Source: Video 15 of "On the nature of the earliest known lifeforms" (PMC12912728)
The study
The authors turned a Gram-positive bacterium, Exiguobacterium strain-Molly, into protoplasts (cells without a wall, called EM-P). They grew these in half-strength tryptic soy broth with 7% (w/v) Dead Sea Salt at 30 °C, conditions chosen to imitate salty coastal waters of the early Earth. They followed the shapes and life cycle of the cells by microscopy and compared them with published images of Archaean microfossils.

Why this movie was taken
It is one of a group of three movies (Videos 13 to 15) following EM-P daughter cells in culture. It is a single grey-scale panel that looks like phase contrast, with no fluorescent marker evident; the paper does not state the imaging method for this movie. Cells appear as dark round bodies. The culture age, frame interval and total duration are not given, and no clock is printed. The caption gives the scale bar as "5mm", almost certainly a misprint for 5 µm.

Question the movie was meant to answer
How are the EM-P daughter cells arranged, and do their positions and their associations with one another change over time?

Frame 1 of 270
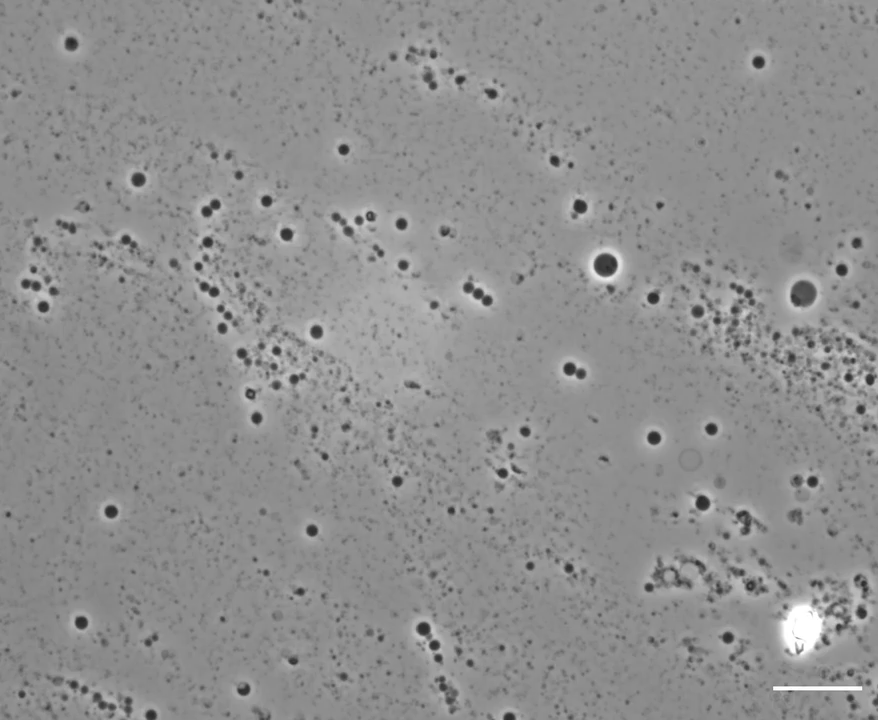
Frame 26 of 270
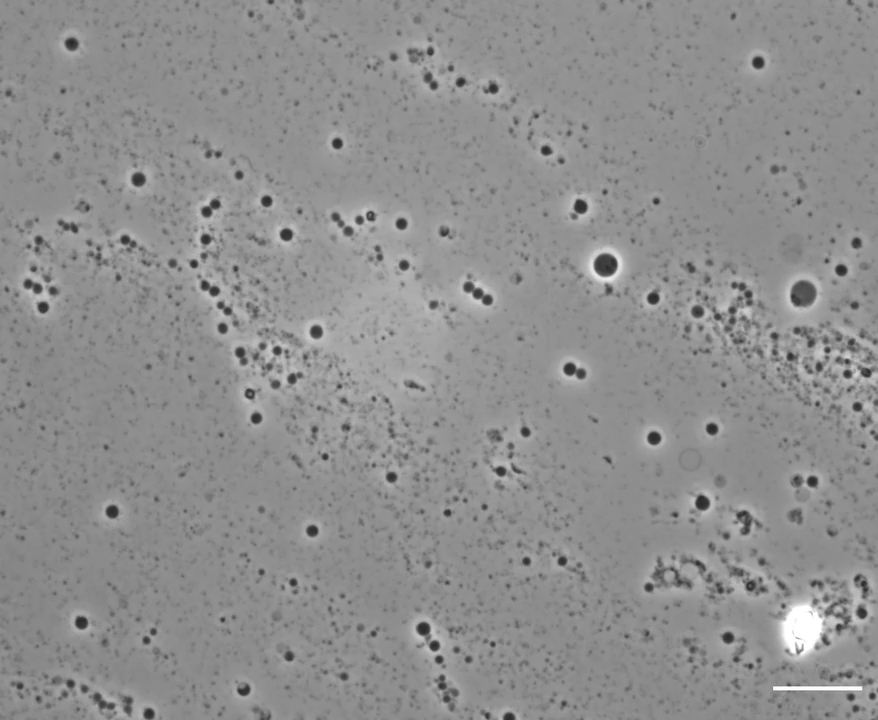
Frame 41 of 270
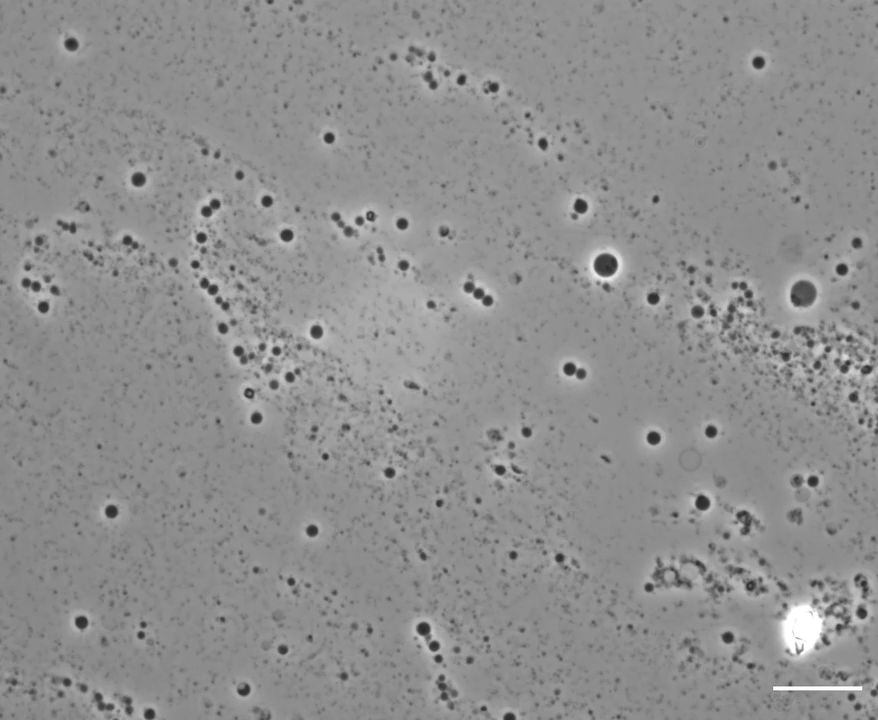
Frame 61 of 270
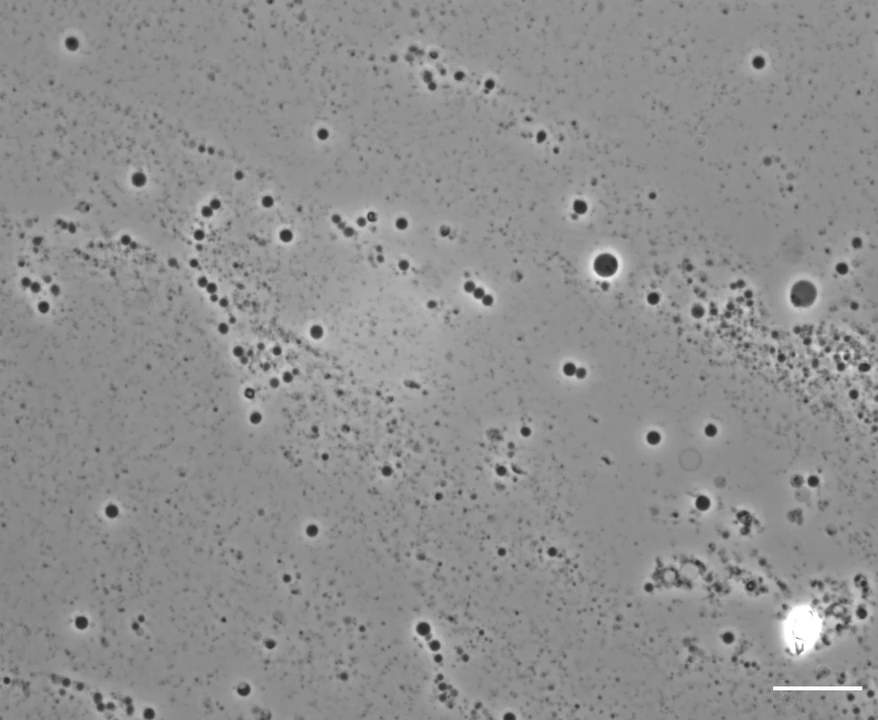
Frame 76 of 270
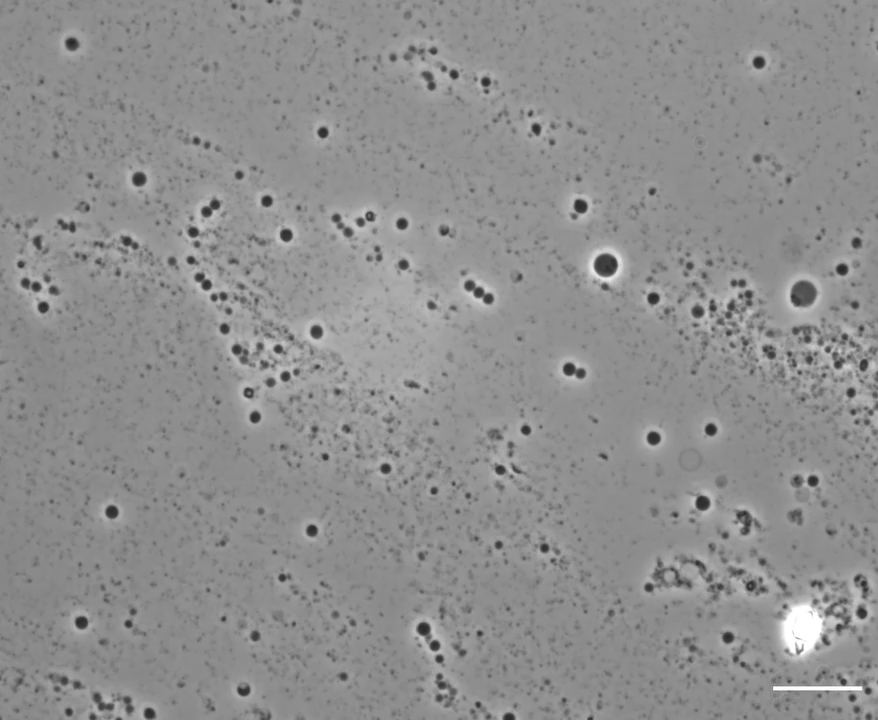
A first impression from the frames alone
One curved file breaks into separate short groups while its remaining members pack closer. Seen: at frame 1 the file is a nearly continuous arc. By frame 266 the upper daughter has left up-flow neighbours behind, and its gap to the next file member grows from about 1.4 to about 3 µm. A second gap opens lower down, between the small pair and a stationary file cell, from about 0.7 to about 2.4 µm. Meanwhile the three cells between the gaps close into a tight row. These are estimates from the close-ups, taking the bar as 5 µm. The notes describe the closing up and the departing daughter, but not that the file splits into an isolated daughter, a short row and a lower cluster. Inference: stuck members act as fixed points and loose members move on, so one string can become several short chains without any division. If so, chain length and number in a culture, or in a microfossil, need not record reproductive events.

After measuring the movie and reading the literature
Loose row of wall-less bacteria drifts apart
In one movie, one curved row of wall-less bacterial daughter cells opened at three of nine gaps and closed at two while some cells stayed put and others moved with the nearby granules; the authors already cite this movie as showing strings fragmenting.

Limits first: the cause could not be tested. There is no sealed chamber, dye or clock, and this is one row in one movie. Measured over the whole field, neighbours part about as often when followed backward from the end (34 of 261 pairs) as forward from the start (29 of 261). So the movie does not show net fragmentation beyond mixing.

Wall-less Exiguobacterium daughters often lie in rows. The reader saw one curved row come apart in two places and bunch up between. Tracking through the 54 distinct images confirms it. Of nine successive gaps, three opened by more than 0.5 µm, two closed by as much, and four changed less. The two named gaps grew from 1.49 to 3.24 and from 0.80 to 2.68 µm, while a fixed pair stayed at about 5.8 µm. The large cells were never lost; the small tumbling pair is less secure. The row was not continuous to begin with, since some gaps were already two to three cell widths. The 'tight row' is one gap closing beside a touching pair.

Why did it part? What is seen is a shared drift past still cells. Thirty-three of 35 moving daughters went up-left, and 65 of 111 tracked hardly moved. Granules drifted the same way in 11 of 11 windows and in 8 of 8 with daughters masked. The estimator recovered synthetic drift and reversed with time, although a shuffled control was erratic. Steps were uncorrelated across both named gaps. Neither showed a lasting thread like the visible tether in Video 12. A thinner tether remains possible, and the null scores for that test are broad. That liquid flow drives the drift, and that sticking holds the still cells, are inferences. A moving network of debris could look similar.

No string split in the four other movies opened; with matched thresholds, opened pairs were 10 of 2583, 0 of 128, 1 of 227 and 0 of 36. Unequal tracking and unknown durations make this weak.

The headline is in print. The source says strings fragment into smaller strings, cites this movie, blames motion, and reads some fossils as shorter fragments. Figure 3H shows a similar field in stills. The 2024 paper describes the same step. In Listeria L-forms, flow stretched a strand about 100-fold without breaking it, so an open gap need not be a break. What is left is modest: measured gaps that close as well as open, in one row. The fossil inference, that chain length need not record division, follows from the authors' own account and is not tested here.

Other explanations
1. A tethered string broke through the daughters' own motion (authors' reading): about 12%. For: tethers are drawn in Figure 3F,G. Against: shared direction, uncorrelated steps, no Video-12-like thread in 2 of 2 opening gaps. Not excluded: a thinner or out-of-focus tether, or one lost before frame 1. Single-frame profiles did show dark dips in some frames, probably granules or the small body u.

2. An elastic network of debris contracting or relaxing up-left, carrying cells and granules together: about 10%. For: granules may be linked to cells. Against: immobile cells sit among movers. Not testable without a free tracer.

3. Active motility, growth or division: about 2%. Movers share the granules' direction; no new cell was seen in the file.

4. Swapped tracks, stage drift or splice: about 1% for the two main gaps.

Nested question, not a competing share: whether this file was ever a biological string. About 50:50; gaps of 2–3 cell widths at frame 1 speak against it, and no movie of its origin exists.

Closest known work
PMC12912728 (source, passages and figures opened): same movie, same event, same general reading. Not found there: gap measurements, drift, still cells, closing gaps.

PMC10963365 (same group, Sci Rep 2024; passages opened; its figures and videos not viewed): strings of daughters detach and fragment stepwise (Fig. 3f–i, Videos S9–S11); none of the static-culture morphologies, strings included, were seen on a shaker. Same organism and event; no tracking in the passages read.

PMC5123018 (Listeria L-forms; passages opened): flow stretched a strand from 0.3 to 28 µm without rupture; swirling can free cells (data not shown). Same link between outside force and separation; different species, tethers visible, flow controlled. It warns that an opened gap need not mean a broken link.

PMC13090026 (Microcystis colonies; listing only, not opened).

Left as new: measured opening and closing in one file.

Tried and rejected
- Net fragmentation across the field: rejected; forward and backward counts match.
- Repeat in Videos 12, 13, 14, 16: not seen; an earlier pixel-threshold version agreed but was not like-for-like.
- Single-frame thread search: inconclusive, dark dips in some frames. Replaced by a time-averaged test with a visible-tether control. Its limits: the control was scanned for the best line and may include beads; random-pair null scores were broad (5–95%: −25 to +20).
- Granule drift possibly carried by cells: masked repeat kept the drift.
- Time-shuffled drift control: erratic.
- Searches on fossil taphonomy and vesicle fission: no closer match.

